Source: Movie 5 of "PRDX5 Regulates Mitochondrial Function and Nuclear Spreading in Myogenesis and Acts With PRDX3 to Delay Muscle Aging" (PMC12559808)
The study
The authors grow primary mouse myoblasts into myotubes and ask what PRDX5, and the related PRDX3, do in mitochondria, in the positioning of nuclei and in muscle ageing.

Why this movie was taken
To compare mitochondria in living myotubes after gene knockdown. Cells come from wild-type mt-GFP mice and were given siRNA at the start of differentiation, then filmed at 48 h. Labelled panels, left to right: siCtrl (control, two panels), siPrdx5, siTrak1. Trak1 encodes Milton, an adaptor that links mitochondria to kinesin motors. Green: GFP in the mitochondrial matrix. Red: mCherry-tagged Map7, marking microtubules. Blue: Hoechst, nuclei. White dotted outlines are drawn on three panels; the caption does not explain them. Super-resolution Zeiss Lattice SIM 5, short continuous live imaging; frame interval and duration not stated, no clock printed. Scale bars 5 µm; magnification differs between panels.

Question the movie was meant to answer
How are mitochondria arranged and how do they move relative to microtubules in control myotubes, and does this differ when Prdx5 or Trak1 is knocked down?

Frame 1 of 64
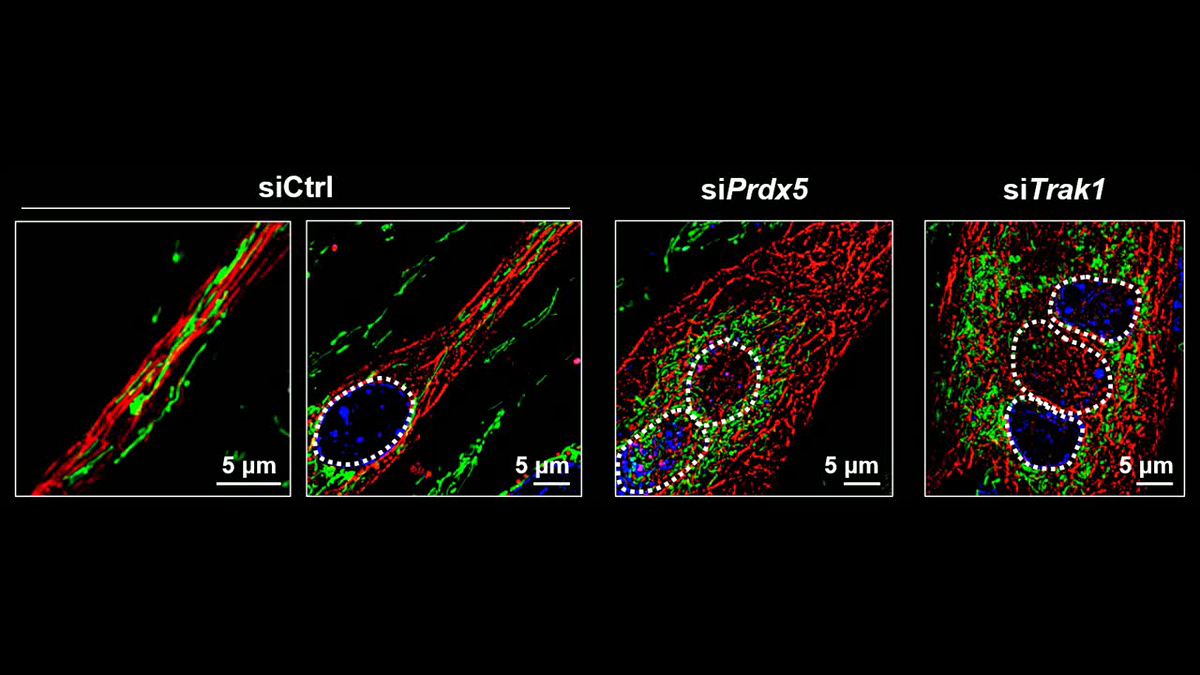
A myotube is a syncytium made by myoblast fusion, and it has to distribute nuclei and mitochondria along a long, shared cytoplasm. In other work, differentiating muscle cells nucleate microtubules largely from the nuclear envelope and align them lengthwise. Kinesin-1 then carries mitochondria along these tracks through Miro and TRAK adaptors, and Map7 helps recruit kinesin-1 to the microtubules and position nuclei. PRDX5 removes peroxides and has no known motor role, so the test is whether losing it resembles losing the adaptor.

In control cells, Map7 marks parallel microtubule bundles that converge into the narrow process beyond the nucleus. Slender mitochondria lie between and along them, one stretching from the nuclear edge into the process. Neighbouring cells without Map7 signal, probably not expressing the construct, also hold elongated, aligned mitochondria.

In the siPrdx5 myotube, short mitochondria crowd around two nuclei (the dotted outlines evidently trace nuclei), while the cytoplasm beyond has abundant microtubules but few mitochondria. Tracks are therefore present, though more meshlike, which suggests a fault in attachment, transport or mitochondrial shape. The siTrak1 myotube similarly holds short mitochondria beside three closely packed nuclei. These fields differ in cell width and scale, and one frame cannot show motility.

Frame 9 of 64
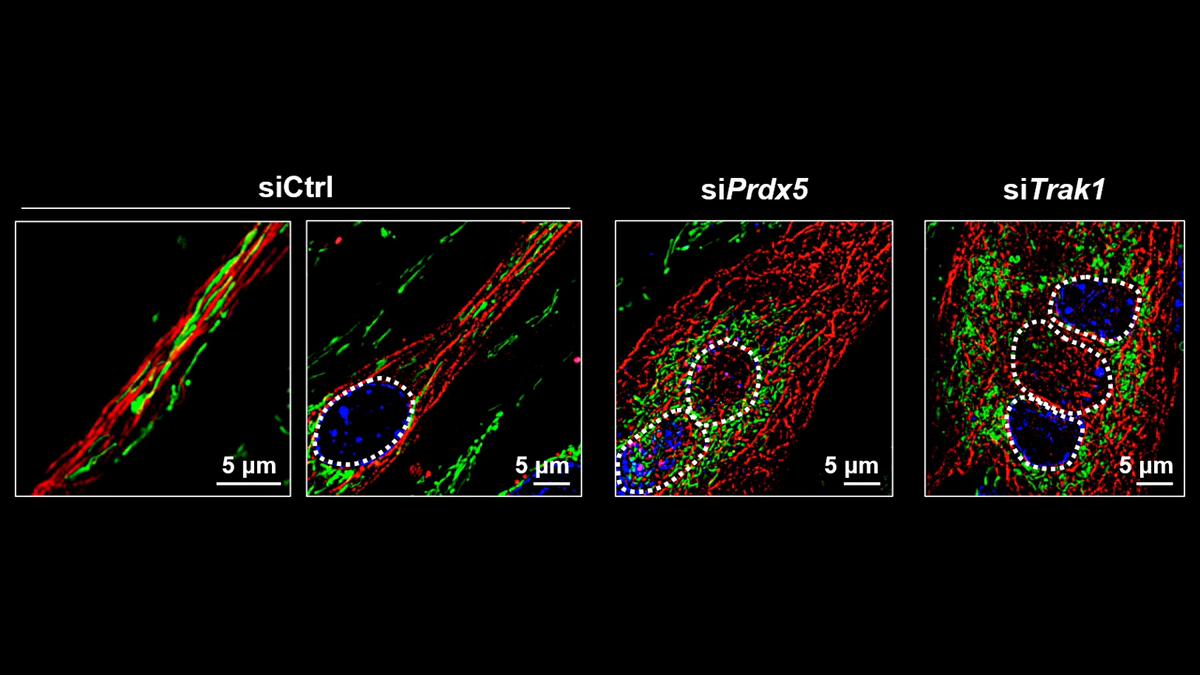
Control mitochondria are already changing along their tracks, by stretching and shortening in place and, in one case, by travel. In the nucleated control cell, the long mitochondrion keeps its base at the nuclear edge while its far tip first holds, then draws back by roughly 2 µm. In the neck of the process, a hooked mitochondrion lengthens into a narrow hairpin parallel to the Map7 bundles. One end staying put suggests tethering while motors pull on the rest, though partial fission or drift out of the focal plane could also shorten a visible tip. On the shoulder of the nucleus, a compact mitochondrion moves nearly 2 µm toward the process along a Map7-lined edge bundle. Thin mitochondria also become visible near the nucleus, but their origin is unclear. In the other control cell, mitochondria rearrange along the bundle.

In the siPrdx5 and siTrak1 myotubes, the mitochondria stay crowded near the nuclei and shift only slightly between images. One siPrdx5 tip at the crowd's edge creeps outward by about half a micrometre, but no organelle visibly leaves for the microtubule-rich periphery. That fits poor outward transport, but organelles this small and dense cannot be followed individually here, so local jiggling remains possible.

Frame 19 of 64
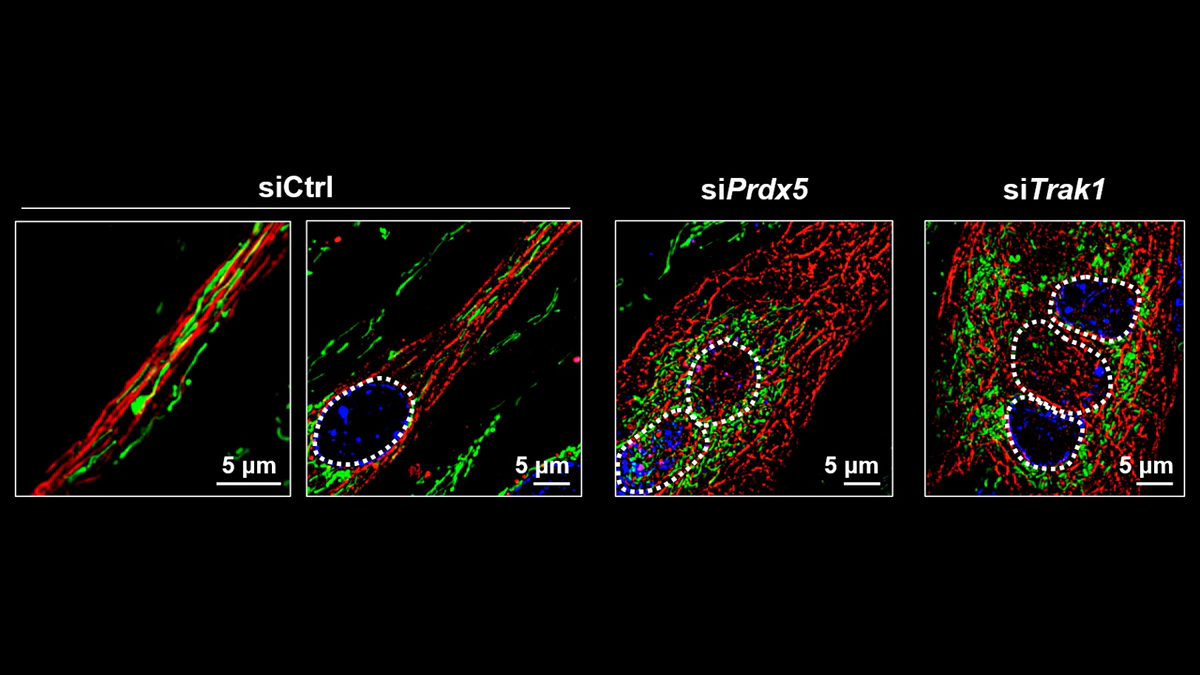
Control mitochondria now travel in both directions within one cell. The compact mitochondrion beside the nucleus keeps advancing in steps, a further 2 µm or so along its Map7-lined edge bundle toward the process. Meanwhile a thick mitochondrion in the neck lengthens and its centre slides more than 1 µm the other way, toward the nucleus. The nucleus and its chromocentres hold still, and the opposite directions also argue against drift of the whole cell. Outward motion fits kinesin-1 and inward motion fits dynein, both of which TRAK adaptors can recruit (PMC10011603), although microtubule polarity is not labelled. The hairpin next to the thick mitochondrion persists, then opens into slim strands parallel to the microtubules. The long mitochondrion at the nuclear edge thins and ends as separate visible segments; fission is possible, but so is a bend out of focus.

In the siPrdx5 myotube, a slender mitochondrion at the edge of the crowd creeps outward beside the microtubules, its tip gaining about 0.7 µm in small steps. The crowd itself does not spread, and in the siTrak1 myotube mitochondria shift only locally. Knockdown mitochondria thus still change position, but over shorter distances than the few control organelles that can be traced.

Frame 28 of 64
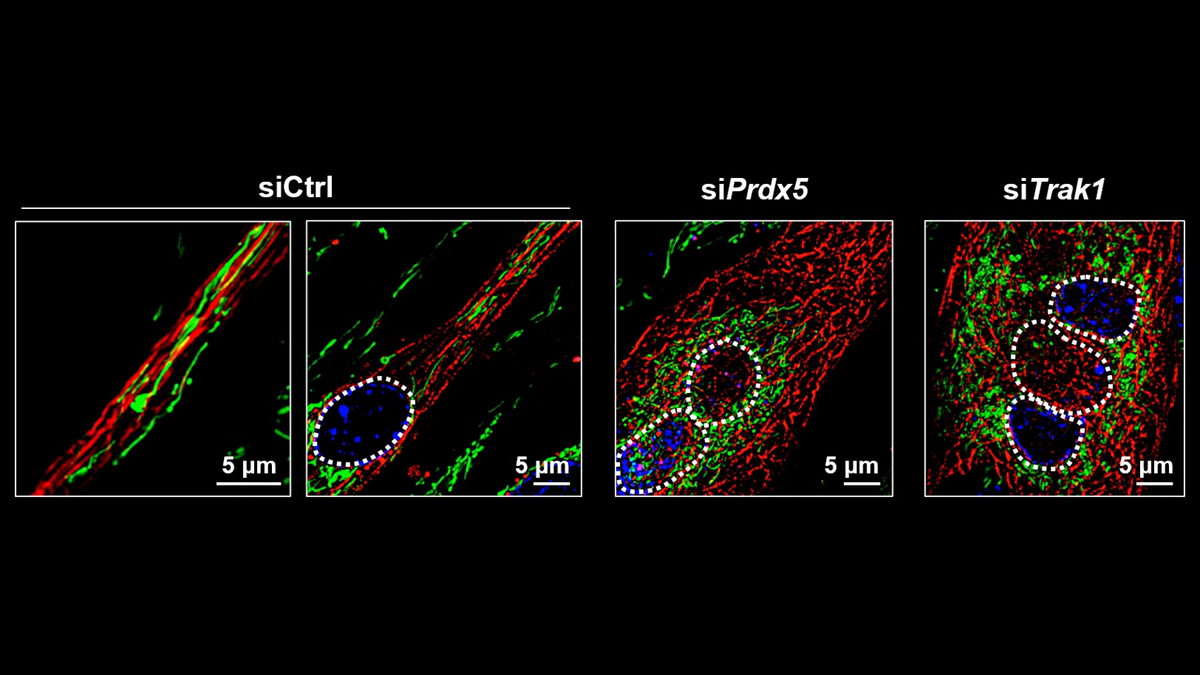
The compact control mitochondrion now turns round. After holding its furthest position for most of this stretch, it slips about 1 µm back along the same Map7-lined edge bundle and rounds into a ring with a short tail still pointing toward the process. The outward travel seen earlier was therefore not a committed delivery: either dynein took over, or the outward pull let go while the tail stayed attached. The ring could be a curled tubule or an indented spheroid, which look alike by light microscopy; electron microscopy of uncoupled cells found that most apparent rings were spheroids (PMC5762872).

In the same cell, a slender mitochondrion again reaches from the nuclear edge into the base of the process, where only separate segments were visible before. That weakens the case for lasting fission: the tubule may have thinned or left focus, or re-fused. A short spur also appears beside it at the nuclear edge. In the other control cell, a thin mitochondrion beside the Map7 bundle becomes continuous across a faint middle stretch while both ends stay put, which suggests matrix GFP refilling a constriction or the tubule returning to focus. A swollen body changes outline but keeps its position and its tail along the microtubules, as if anchored.

In the siPrdx5 and siTrak1 myotubes, mitochondria rearrange locally without net spread away from the nuclei, and the siPrdx5 tip at the crowd's edge gains nothing further.

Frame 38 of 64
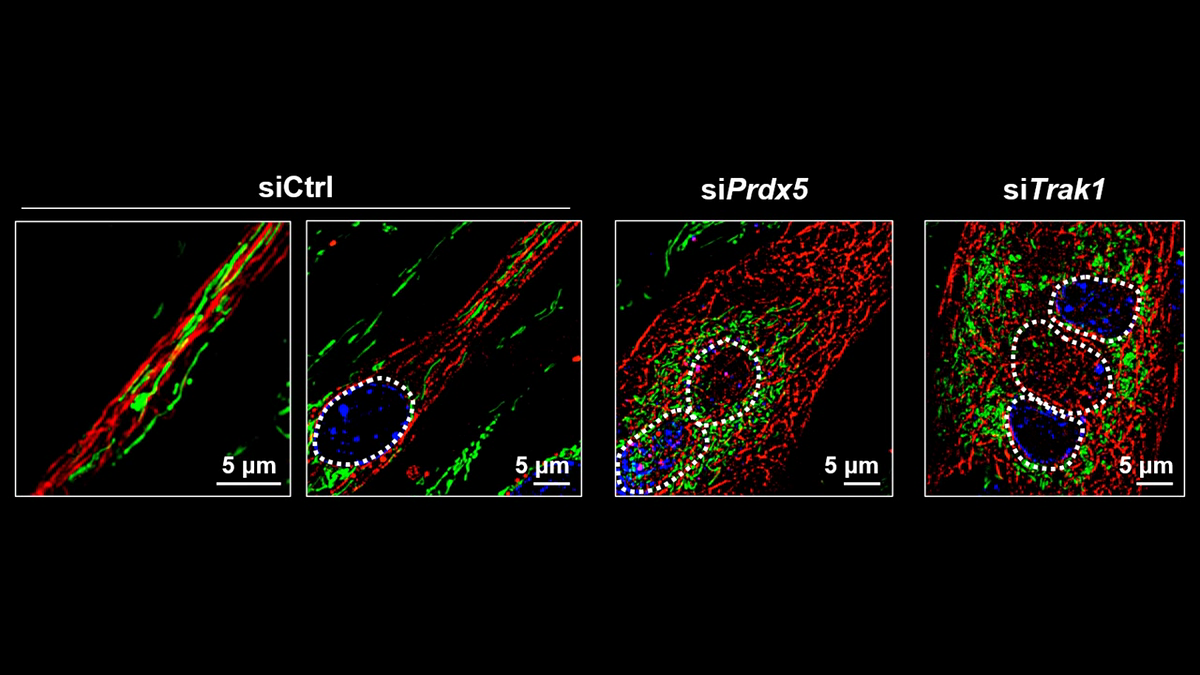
The compact, ring-shaped control mitochondrion completes its return. It slides nearly 2 µm further toward the nucleus along the edge bundle, then pauses there, still compact and often showing a hollow centre. Altogether it has given back about 2.5 µm of the distance it gained, so outward and inward movement share one route, as expected if opposing motors take turns on the same organelle. Microtubule sliding could also carry it, since the Map7-marked tracks around it rearrange too. The slender mitochondrion at the base of the process stays, but its far tip draws back toward the nucleus by less than 1 µm. The swollen body in the other control cell remains nearly in place.

In the siPrdx5 myotube, the slender mitochondria at the outer edge of the crowd mostly hold their reach beside the Map7-marked microtubules. One tip slips back slightly and then recovers, for a net change of only about 0.2 µm, while another keeps its place. Mitochondria in this cell can still lie along tracks, so Prdx5 loss has not abolished contact with the cytoskeleton, but this stretch shows no outward advance. The crowd stays put, and the periphery remains rich in tracks and poor in mitochondria. In the siTrak1 myotube, mitochondria again only rearrange locally.

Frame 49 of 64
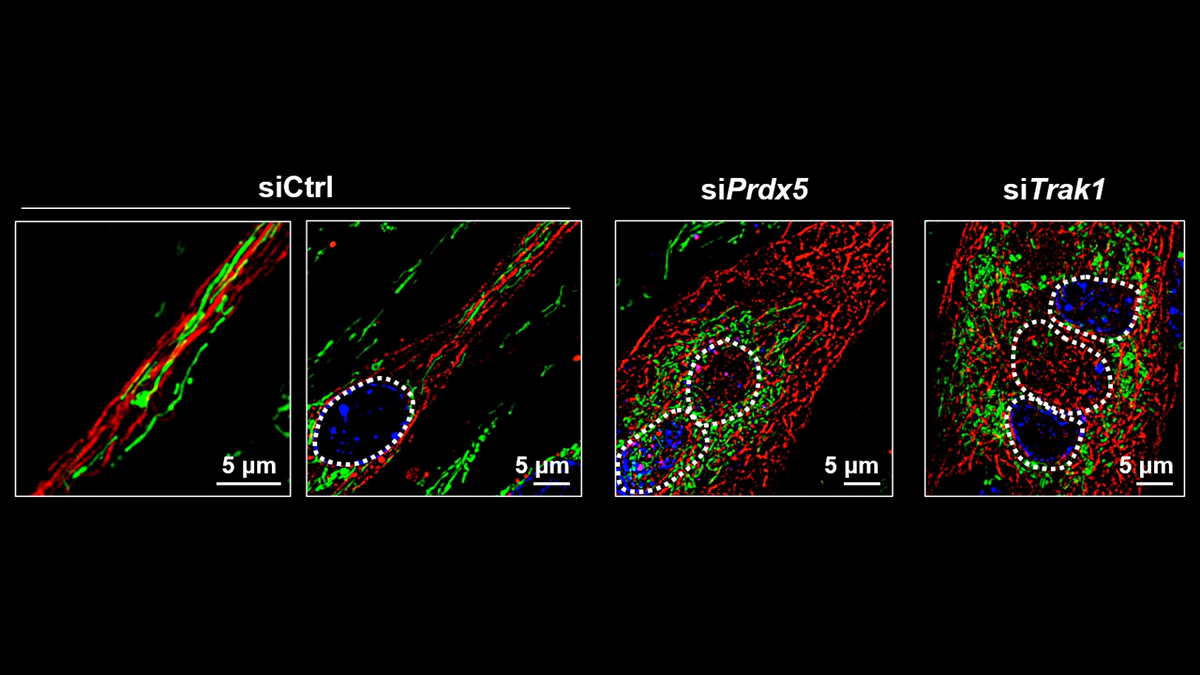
Control mitochondria keep remodelling around partly fixed points. In the neck of the process, the mitochondrion between the Map7-lined bundles first gathers into a thicker, compact body, then draws out into slim strands with a fine tail trailing toward the nucleus. Its centre hardly moves. It also changed between thick and drawn-out forms earlier, so it can reshape repeatedly, probably under opposing motor pulls, although overlapping tubules sliding past one another could look the same. The slender mitochondrion at the base of the process loses its visible contact with the nuclear edge, leaving a small gap, while its far end stays put. The compact ring-shaped mitochondrion near the nucleus dips back toward it, then moves out again by about 1 µm, so its reversals continue. The swollen body in the other control cell creeps along its bundle by about a quarter of a micrometre, so it is slow rather than perfectly anchored.

In the siPrdx5 myotube, the slender mitochondria at the edge of the crowd still point outward and gain little further ground. As in the siTrak1 myotube, the remaining mitochondria only rearrange locally, so reaching along a track has not become net dispersal.

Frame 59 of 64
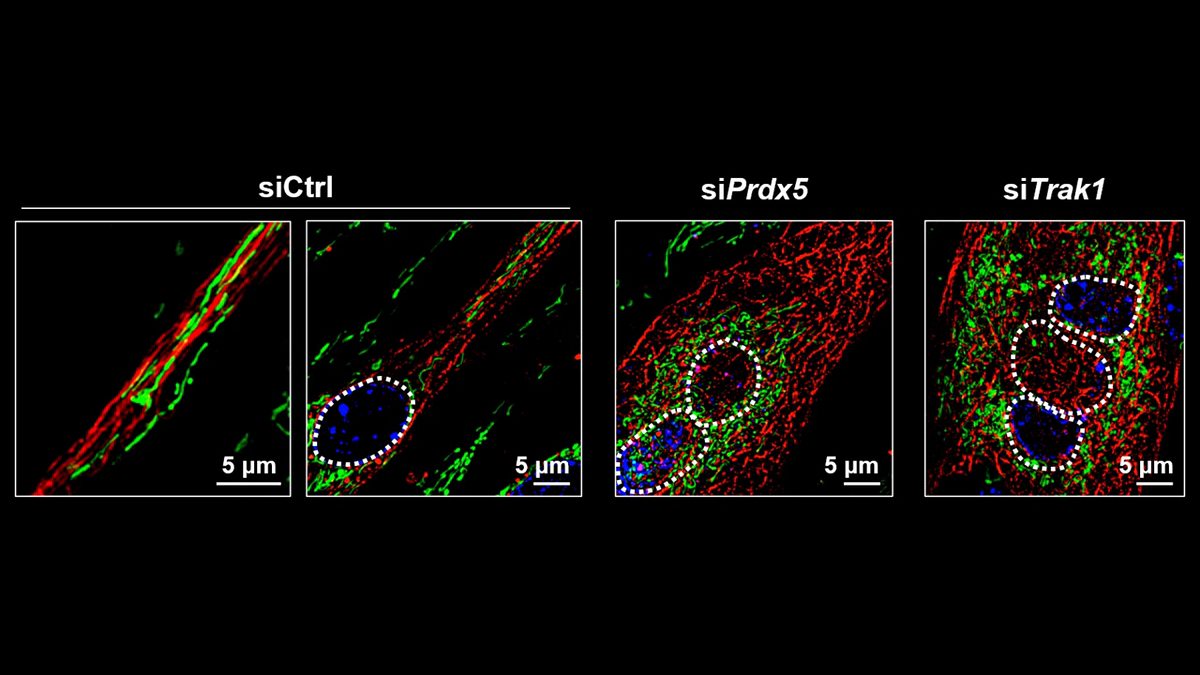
A control mitochondrion buckles. The slender one at the base of the process, now free of the nuclear edge, bends from a gentle arc into an S: its ends come closer, from about 6.0 to 5.3 µm apart, while its visible contour stays near 6 µm. A tubule that shortens its span without losing length is probably being pushed from its ends or has lost the tension that kept it straight. The nearby Map7-marked microtubules are also curved, so it may be following or being bent with them. The compact ring-shaped mitochondrion shuttles out by about 1 µm and back, and the strand in the neck shifts toward the nucleus by a similar distance. Control mitochondria are therefore still active.

The siTrak1 myotube keeps its mitochondria almost stationary even with tracks alongside them. A dense clump lies between the clustered nuclei and the lengthwise Map7-marked microtubules, and its short mitochondria change outline slightly without leaving. Track supply is therefore unlikely to be the limit here, which fits weak coupling to kinesin-1 after adaptor loss, though entanglement or tethering could also hold them. Map7 filaments also cross the middle nuclear outline, where Hoechst is sparse, so the optical section probably grazes that nucleus and shows microtubules on its surface. Mitochondria also fill a broad band beside the nuclei, so confinement is clearer in siPrdx5, where the crowd again rearranges without dispersing.

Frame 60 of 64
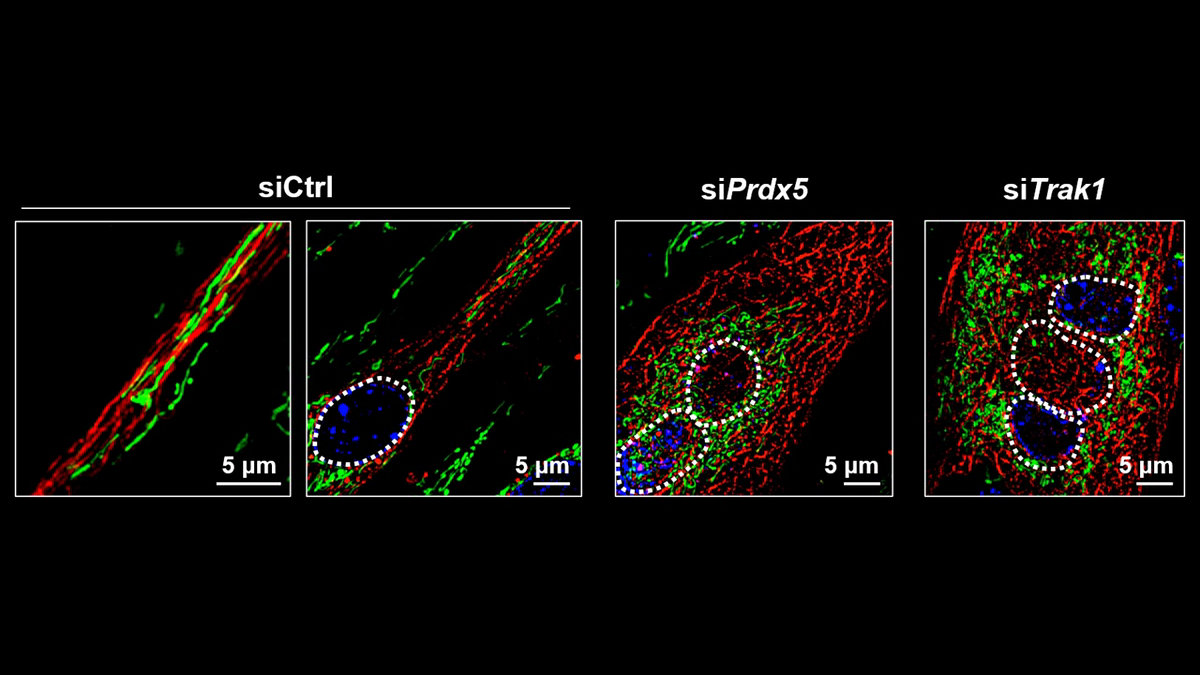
No time passes for the cells here: this frame repeats the same recorded image, so the lack of change says nothing about tethering, pausing or relative speed in any of the four fields.

The siPrdx5 arrangement can still be read from it. The slender mitochondria at the edge of the crowd lie beside Map7-marked microtubules, and the one that crept outward by about 1.4 µm over the earlier part of the movie still keeps that reach. Calling the siPrdx5 mitochondria uniformly "short" was too simple: the edge of the crowd includes curled tubules and straight ones, one about 5 µm long. Restricted distribution therefore looks like a safer description of this cell than wholesale fragmentation.

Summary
A myotube distributes mitochondria along microtubules; in other work, TRAK and Miro couple them to kinesin-1, which Map7 helps recruit, and TRAK also recruits dynein (PMC10011603). No clock is given, and the 64 frames hold only 19 distinct images, so times are frame numbers and many neighbouring frames, including 59 and 60, are repeats. Control mitochondria lay mostly slender and parallel to Map7-marked bundles. They remodelled in place and also moved both ways: a compact mitochondrion travelled about 3.5 µm outward along an edge bundle by frame 19, became ring-shaped and slid about 3 µm back between frames 22 and 32, then shuttled by about 1 µm. A thick mitochondrion in the neck slid about 2 µm toward the nucleus by frame 19. A slender one detached from the nuclear edge by frame 41 and buckled into an S from frame 52. In the siPrdx5 myotube, mitochondria stayed crowded around two nuclei while the periphery kept abundant microtubules; one tip crept about 1.4 µm outward, mostly by frame 22, and stayed near there. In the siTrak1 myotube, mostly short mitochondria beside three clustered nuclei rearranged locally without dispersing.

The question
The movie answers partly. Arrangement differs throughout: control mitochondria align with parallel bundles and enter the process, siPrdx5 mitochondria remain perinuclear despite available tracks, and siTrak1 mitochondria form disordered bands and clumps beside the nuclei. Confinement is clearest in siPrdx5, so the two knockdowns look related but not identical. Movement differs too, image for image: at similar magnification, mitochondria in the nucleated control cell changed more between images than in either knockdown during every interval, and only controls showed micrometre-scale runs and reversals. Yet the interval between images is unknown and may differ among panels; mitochondria in a cell without Map7 signal beside the siPrdx5 myotube were also quieter than those in the control's neighbours. Control Map7 tracks also shifted more, so some mitochondria may have been carried. With different cell regions and one or two cells per condition, a true speed defect and its mechanism are not established.

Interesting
First, Map7-marked microtubules look meshlike around and beyond the siPrdx5 nuclei but bundled in controls. Prdx5 loss might disturb microtubule order, although the wider cell could explain it, since siTrak1 microtubules are similarly less aligned; confidence is low. Tubulin staining in width-matched myotubes, with siRNA-resistant Prdx5 rescue, would test this.

Second, the compact control mitochondrion reverses on one route and turns ring-shaped as it retreats. It could be a curled tubule switching between kinesin and dynein, or a stressed organelle whose indented spheroid only looks like a ring, as most do after uncoupling (PMC5762872). I am confident of the reversal, but not of its cause. A membrane-potential dye with labelled microtubule plus ends, followed by correlative electron microscopy, could separate these.

Third, siPrdx5 mitochondria include curled and straight tubules, one about 5 µm long, whereas siTrak1 mitochondria look mostly short. The position defect may therefore separate from fragmentation, and Prdx5 loss may not simply copy Trak1 loss. In the paper's Movie 3, wild-type mitochondria around crowded nuclei also look short and clumped, so cell region matters. Confidence is moderate in these cells and low in general. Measuring length and nuclear distance in three dimensions, in matched regions and with photoactivated matrix GFP to follow fusion and transport, would test it.

